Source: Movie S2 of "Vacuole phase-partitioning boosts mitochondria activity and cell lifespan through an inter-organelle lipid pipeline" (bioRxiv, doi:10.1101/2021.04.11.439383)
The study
The authors starve Saccharomyces cerevisiae of glucose either acutely or gradually (glucose restriction, GR), image organelles in living cells, and ask how vacuole membrane, autophagy, lipid traffic and mitochondria are related.

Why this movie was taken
It compares autophagy across treatments. Control-strain (BY4742) cells express GFP-Atg8, a marker of autophagosomes. Four panels, left to right: Fed (untreated; complete medium, 2% glucose), Acute GR (nitrogen-free medium, 0.4% glucose), Gradual GR (nitrogen-free medium, 2% glucose) and Rapamycin (250 nM). Treated cells were filmed after about 1 h of treatment. Each frame is a sum intensity projection, shown in what appears to be inverted grey (darker = more GFP). The printed clocks run 0 to 580 s in the first three panels and 0 to 870 s in the rapamycin panel; with 30 frames this is about 20 s and 30 s per frame, so the panels are not on the same time base. Scale bar 1 µm.

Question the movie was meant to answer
How does GFP-Atg8 behave over time in each of the four conditions, and does autophagosome formation differ between them?

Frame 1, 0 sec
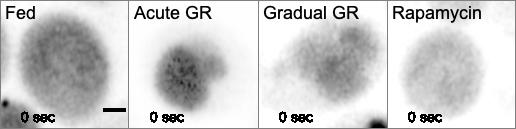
Atg8 is a small ubiquitin-like protein that normally sits soluble in the yeast cytosol. When autophagy is induced, it is conjugated to phosphatidylethanolamine and gathers at the phagophore assembly site beside the vacuole. The cup grows, closes into an autophagosome and fuses with the vacuole. In nitrogen-starved or rapamycin-treated yeast, TORC1 inhibition releases the Atg1 complex to start this, and a GFP-Atg8 dot typically brightens and vanishes over several minutes. The movie can therefore test whether dots form and complete that cycle under each treatment.

At the start, the fed cell keeps Atg8 mostly dispersed, with only fine mottling, as expected with TORC1 active. The dot in its neighbour could be a Cvt vesicle, which forms even in rich medium. The acute GR cell differs: its larger body holds a dozen or so small dark grains scattered widely, while a smaller, paler lobe beside it has few or none. The lobe could be a bud, or cytoplasm bent around a vacuole that excludes Atg8. The grains are more numerous than one assembly site would give; they could be small Atg8 clusters or coarse image noise, and one frame cannot tell. The gradual GR and rapamycin cells show diffuse Atg8 without a clear punctum, though the gradual GR cell's neighbour has a dense spot. After about 1 h of treatment, these two cells may simply be between autophagosomes.

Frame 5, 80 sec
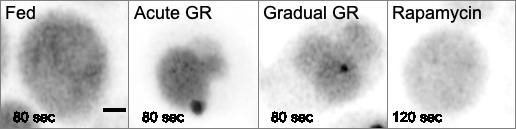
Two starved cells now concentrate Atg8 at a single site, which fits autophagosome assembly better than the scattered grains did. In acute GR, a compact Atg8 spot appears at the cell edge by 20 s, enlarges through 60 s to roughly half a micron, and shifts along the edge; at 80 s it is still large but slightly less dense. That is within the size range of yeast autophagosomes. Growth within about a minute is quick, since phagophores usually take a few minutes to grow [PMC7138244], but in starved yeast autophagosomes of similar size take very different times to form [PMC10148235]. Speed alone therefore does not separate a fast phagophore from an Atg8 cluster. The fine grains lose contrast as the spot grows and do not hold their positions between frames, so they are unlikely to be stalled assembly sites; whether they feed the large spot is a guess.

The gradual GR cell starts a site of its own: a faint speck at 60 s in the cleft between its lobes, then one small, sharp punctum about half a micron away at 80 s. Atg8 stays dispersed in the fed cell and, through 120 s, in the rapamycin cell. No cycle has yet finished in the treated cells.

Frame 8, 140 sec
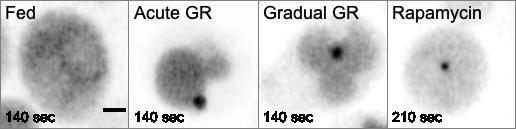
Rapamycin now triggers autophagosome assembly at one site. Atg8 gathers faintly there at 150 s, then strengthens through 180 and 210 s while staying nearly in place. This gradual rise is what Atg8 recruitment to a phagophore assembly site should look like once TORC1 is inhibited.

In gradual GR, Atg8's sharp punctum is gone from its 80 s position. A weaker one lies about 0.6 µm away at 100 s, back where the faint speck was at 60 s, then broadens and becomes dense by 140 s, at roughly half a micron. It could be one structure swinging out and back along the vacuole, or a lasting site in the cleft with a separate brief punctum at 80 s; 20 s sampling cannot decide, so I would not call this a completed cycle.

The acute GR spot persists, irregular at 100–120 s and compact again at 140 s. The fed cell still keeps Atg8 dispersed.

The smaller lobe of the acute GR cell changes its outline too fast for a walled bud, so it is more likely cytoplasm around an Atg8-free vacuole.

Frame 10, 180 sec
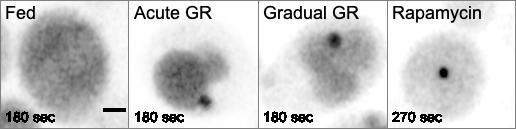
Rapamycin's assembly site keeps recruiting Atg8: its punctum darkens and widens from roughly 0.3 to 0.4 µm between 210 and 270 s, barely moving. About two minutes of steady accumulation fits a phagophore growing at a tethered site, probably beside the vacuole, better than a passing cluster would.

In gradual GR, Atg8's spot moves about half a micron toward the cell edge and changes form. Dense at 140 s, it is paler, broader and irregular at 160 s, then rounder and partly denser again at 180 s. Atg8 may be spreading over an expanding membrane, but a ring or cup is not resolved, and movement during z-sectioning could also blur it. This mobility makes one travelling structure more plausible for the earlier jump.

In acute GR, the Atg8 spot elongates and weakens by 180 s. This could be early Atg8 release or loosening of a cluster, but it recovered from a similar irregular phase before, so I would not call it completion. The fed cell still forms no distinct punctum.

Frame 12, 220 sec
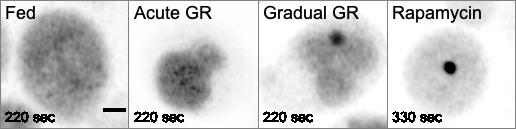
The acute GR cell loses its large Atg8 assembly. At 180 s it is still an irregular spot, by 200 s only a faint speck remains at the edge, and by 220 s it is gone. It lasted about 160 s, a complete rise and loss and the first in this movie. That is short beside a typical nitrogen-starvation autophagosome, but a fast autophagosome that closed and fused with the vacuole would look like this, and so would an Atg8 cluster that came apart. No GFP visibly builds up in the presumed vacuole, although one autophagosome's worth spread through a large vacuole might not show. As the spot goes, the fine grain sharpens across the cytoplasm, much as at time 0 before it formed. Atg8 returning to the cytoplasm would be one explanation, but nothing shows material passing between them.

Under rapamycin, Atg8's single punctum widens from about 0.4 to 0.5 µm, drifting slightly, after three minutes of sustained accumulation. This supports continued phagophore growth, although display saturation hides whether recruitment is slowing.

In gradual GR, the Atg8 structure persists near the cell edge, slightly more diffuse, so completion is not evident. The fed cell stays dispersed.

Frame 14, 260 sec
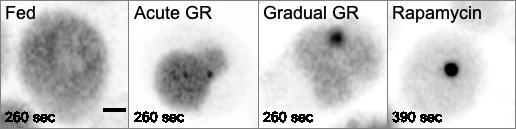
The acute GR cell starts a second Atg8 assembly within about 40 s of losing its first, and nearly 1 µm from it. Atg8 is a faint speck at the notch between the main cell body and the smaller lobe at 240 s, and a compact spot of roughly 0.25 µm by 260 s. A new onset so soon, at a new place, fits either a fresh phagophore assembly site or repeated Atg8 clustering; the onset alone does not decide. If these are phagophores, this cell is starting them in quick succession.

In gradual GR, Atg8 becomes denser again at 240 and 260 s while staying near the cell edge. The earlier paling was therefore not the start of Atg8 release. The structure is probably still assembling, or it moved through focus.

Under rapamycin, Atg8's site widens slightly to about 0.6 µm by 390 s, four minutes after it appeared. The cytoplasm around it is now about a quarter paler than before the site formed, which fits Atg8 being drawn out of the cytosol, though bleaching could contribute. Closure is not resolved. The fed cell still forms no distinct punctum.

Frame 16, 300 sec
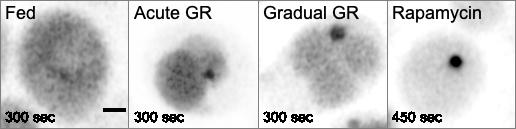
Under rapamycin, Atg8's site stops growing and may be starting to lose protein. The punctum is slightly elongated at 420 s, then rounder and smaller at 450 s, down from about 0.6 to 0.5 µm, five minutes after it appeared. It also drifts about 0.4 µm, so it looks less fixed than before. In yeast, Atg4 strips Atg8 from the outer membrane around the time an autophagosome closes, and this could be the onset of that step. One small decline could also be defocus or bleaching, and closure itself is not visible.

In acute GR, the second Atg8 assembly enlarges to about 0.4 µm by 280 s, then turns irregular and paler by 300 s, repeating the first one's rapid, unstable behaviour. The side lobe broadens within 20 s, further supporting mobile cytoplasm around an Atg8-free vacuole rather than a bud.

In gradual GR, Atg8's spot pales and becomes uneven again without moving much; it recovered from such a phase before, so this is not yet release. The fed cell still forms no clear punctum.

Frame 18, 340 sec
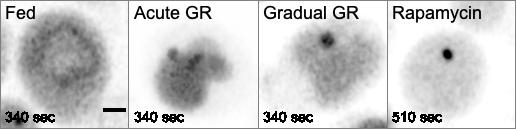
Under rapamycin, Atg8's site keeps shrinking. The punctum narrows at 480 s and is about 0.4 by 0.5 µm at 510 s, six minutes after it appeared, while drifting another 0.5 µm or so toward the cell edge. The surrounding cytoplasm, which paled as the site grew, has regained about a tenth of its signal. Bleaching could not do that, so Atg8 released back into the cytosol around closure is more likely than momentary defocus. The punctum remains dense, so this cycle is not complete.

In acute GR, Atg8 reorganises again. The notch spot enlarges and becomes irregular at 320 s. By 340 s that position has lost it, the side lobe holds only a paler patch, and a fragmented cluster lies nearly 1 µm away; it could be the same material moved, or another site. A separate smooth, rounded body of about 0.4 µm has also emerged at 320 s, bulging from the edge of the cytoplasm into the pale region that is probably vacuole. It is still there and slightly larger at 340 s, so it outlasts a single frame.

In gradual GR, Atg8's spot pales, then is denser but uneven at 340 s, again not release. The clefts in its cytoplasm fill in, probably as vacuole lobes shift. The fed cell's Atg8 rings a paler centre, probably vacuole, without a distinct punctum.

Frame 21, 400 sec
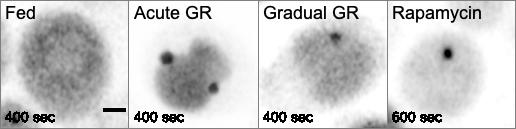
Acute GR now holds Atg8 in two large assemblies at once, more than a single assembly site would give. The cluster left from the notch disperses by 360 s. The rounded body at the edge persists, about half a micron across but pale, and elongated at 380 s. By 400 s, 80 s after it emerged, it has shifted about half a micron and more than doubled its Atg8 signal to become compact and dense. A second spot of roughly 0.4 µm sits on the opposite side, where 380 s showed at most a speck. The edge body is therefore a lasting structure that abruptly gains signal, as a phagophore or Atg8 cluster recruiting protein might, or as a body tilting or moving through focus. Only the second spot appears within 20 s, by rapid assembly or by moving in. The fine grain was already weak before both appeared, so it gives no sign of feeding them.

In gradual GR, Atg8's spot narrows from about 0.5 to 0.4 µm and moves closer to the edge. This could be early release, but it has recovered before.

Under rapamycin, Atg8's punctum stays near 0.4 µm and dense while wandering out and back, so the release I inferred has slowed or paused. The fed cell shows no lasting punctum.

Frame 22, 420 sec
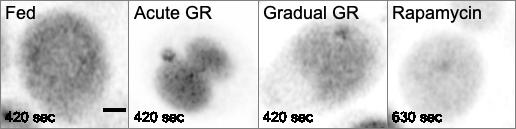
Under rapamycin, Atg8's site ends abruptly, completing the first prolonged rise and loss in this movie. Its punctum is dense at 600 s, but by 630 s about nine tenths of its signal is gone and only a faint, broad patch remains, about 0.6 µm deeper in the cell and close to where the site first formed. After seven and a half minutes of slow assembly and partial shrinkage, loss within 30 s fits an autophagosome fusing with the vacuole, where the Atg8 trapped inside would disperse. Fusion itself is not visible, and the patch could be vacuolar GFP, a remnant or a structure leaving focus.

In acute GR, Atg8 leaves both large assemblies within 20 s. The second spot disappears; the edge body loses about half its signal and becomes a pale, uneven ring of about 0.5 µm. Atg8 left on the surface of a vesicle would look like that, so this is the best hint of an autophagosome in this cell, although a loosening cluster remains possible at this resolution. A deep cleft opens between the lobes, probably as the vacuole shifts.

In gradual GR, Atg8's spot fades to a faint, irregular remnant, now more consistent with release, though it has recovered before. Fed cell Atg8 stays dispersed.

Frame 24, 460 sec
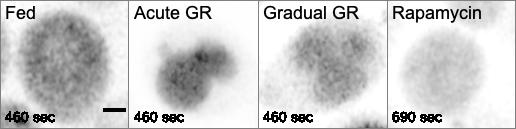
Gradual GR now appears to finish its Atg8 course too. The remnant lies about half a micron away as a faint speck at 440 s, and by 460 s no distinct punctum remains, only diffuse signal in that lobe. Followed as one travelling structure, it lasted a little over six minutes, which fits an autophagosome cycle, though fusion is unseen and it could have left focus. The cytoplasm simultaneously splits into lobes around pale clefts, probably reshaped by the vacuole.

Under rapamycin, the deeper patch is gone by 660 s and no punctum returns by 690 s. This sustained loss strengthens the case for completion over brief defocus, without proving delivery to the vacuole.

In acute GR, the ringed body fades almost completely by 440–460 s, some two minutes after it emerged, so it too has risen and gone. Atg8 meanwhile forms a dense spot of about 0.5 µm within 20 s where the lobe joins the main body, on the other side of that junction from the earlier notch spot and close to where the fragmented cluster lay at 340 s; by 460 s it is already uneven and weaker. A site reused after 100 s could be a recurring assembly site, a structure coming back into view or a cluster re-forming.

The fed cell stays dispersed.

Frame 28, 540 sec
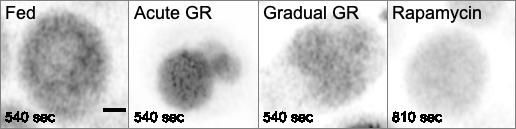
The acute GR cell goes back to its state without a large Atg8 assembly and stays there. The spot at the lobe junction is gone by 480 s, and the fine grain sharpens throughout the main body through 540 s. Its pattern differs from frame to frame and cannot be followed, so it does not show small Atg8 structures moving. Only a small, changing patch forms at the edge of the main body from 500 s. These 60 s make the longest stretch without a large assembly, so the cell may be between rounds of autophagosome formation or may have stopped clustering Atg8. The side lobe rounds up behind a narrower connection but keeps changing outline, so mobile cytoplasm still fits better than a bud.

In gradual GR, Atg8 forms no new punctum through 540 s, and under rapamycin none by 810 s, three minutes after the dense one was lost. Completion remains the better reading for both, with no new site visibly started yet. The gradual GR clefts partly refill, probably as the vacuole shifts.

Fed cell Atg8 again surrounds a paler, probably vacuolar centre, without a distinct punctum.

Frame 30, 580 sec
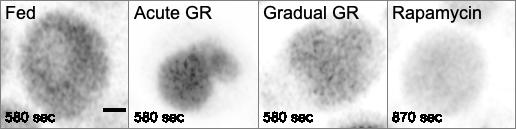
No treated cell starts a new large Atg8 structure before the movie ends. Under rapamycin, Atg8 remains diffuse through 870 s, four minutes after the dense punctum was lost. Its cytoplasm holds the signal it regained as the punctum shrank, so the paling during growth was largely Atg8 recruitment rather than bleaching. In gradual GR, Atg8 stays dispersed for about two minutes after its spot disappeared. Both losses persist, so completed autophagosomes remain likely, though vacuolar delivery was never seen.

Acute GR shows its fine, changing grain without a large assembly, about 100 s after the last. Across the movie this grain is weaker when a large assembly is present, but it never forms structures that can be followed, so it is not evidence that Atg8 shuttles between the two. The large assemblies themselves rose and fell repeatedly, which fits either frequent, quick autophagosome formation or unstable clustering.

Fed cell Atg8 stays dispersed while the paler, probably vacuolar region shifts off-centre, leaving denser cytoplasm opposite.

Thus rapamycin and gradual GR each show one prolonged Atg8 course, acute GR shows several shorter ones, and fed shows none. One main cell per condition cannot establish different autophagy rates.

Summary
Autophagy begins when Atg8, otherwise spread through the cytosol, is attached to a growing membrane cup. In yeast, the cup normally forms beside the vacuole, closes, sheds its outer Atg8 and fuses with the vacuole.

The rapamycin cell shows the course closest to this. Atg8 gathers at one site at 150 s, builds until about 390–420 s while the cytoplasm pales by about a quarter, shrinks while drifting from about 450 s as the cytoplasm partly recovers, and is dense at 600 s but only a faint patch at 630 s. None returns by 870 s.

The gradual GR cell gains a faint speck at 60 s and a sharp punctum at 80 s. If it is one travelling structure, it is dense by 140 s, alternately pales and recovers, fades at 420 s and is gone by 460 s.

The acute GR cell repeatedly forms large Atg8 assemblies: one at the edge (20–180 s), one at the notch beside the lobe (240–320 s, with a displaced cluster at 340 s), a rounded body at the edge (320–440 s, dense at 400 s and ring-like at 420 s), a second spot seen only at 400 s, and one at the lobe junction (440–460 s). Then none forms by 580 s. The fed cell keeps Atg8 dispersed, sometimes around a paler, probably vacuolar region, though dots appear at times in its neighbour.

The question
The movie answers partly. Atg8 behaves differently in the four main cells: no lasting punctum when fed, one prolonged course each under gradual GR (60–440 s) and rapamycin (150–600 s), and four or five shorter assemblies, sometimes two at once, under acute GR (180, 300, 400 and 420 s frames). The prolonged courses fit autophagosome formation and completion. The acute GR cell therefore makes the most Atg8 structures, as more frequent autophagosome formation would, and earlier work found higher total autophagic flux in acute than in gradual GR [PMC5407857]. Unstable Atg8 clusters could give the same pictures.

Whether formation rates differ stays open from this movie alone. There is one main cell per condition, rapamycin was filmed longer and at a slower interval, and neither closure nor vacuolar delivery is visible. The two GR media also differ in glucose only, so low glucose is a plausible cause of the contrast, but untested here.

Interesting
1. The acute GR cell makes several half-micron Atg8 assemblies in under ten minutes. The best-followed two last about two to three minutes, although others appear or vanish within 20–40 s. Several assembly sites working quickly, or clustering of Atg8 under low energy, could explain this. I am confident of the number and short lives, not the cause. Test lipidation-dead Atg8 and *atg1Δ* cells, co-image Atg9 or Atg2, and measure vacuolar delivery of GFP-Atg8 in the same cells.

2. The rapamycin site holds nearly still while growing, then wanders as it shrinks, whereas the gradual GR structure moves early. Release from a vacuolar tether near closure could explain the first, and vacuole movement the second. Confidence is low, with one structure each. Track Atg8 with Vph1 and Atg17 in many cells at faster, volumetric sampling.

3. The acute GR cytoplasm opens deep clefts and reshapes its lobes within 20 s, and gradual GR clefts also open and refill. An enlarged, mobile vacuole probably displaces the cytoplasm; confidence is moderate, since no vacuole or wall is labelled. Add vacuole-membrane and wall dyes, then restore glucose to see whether it reverses.

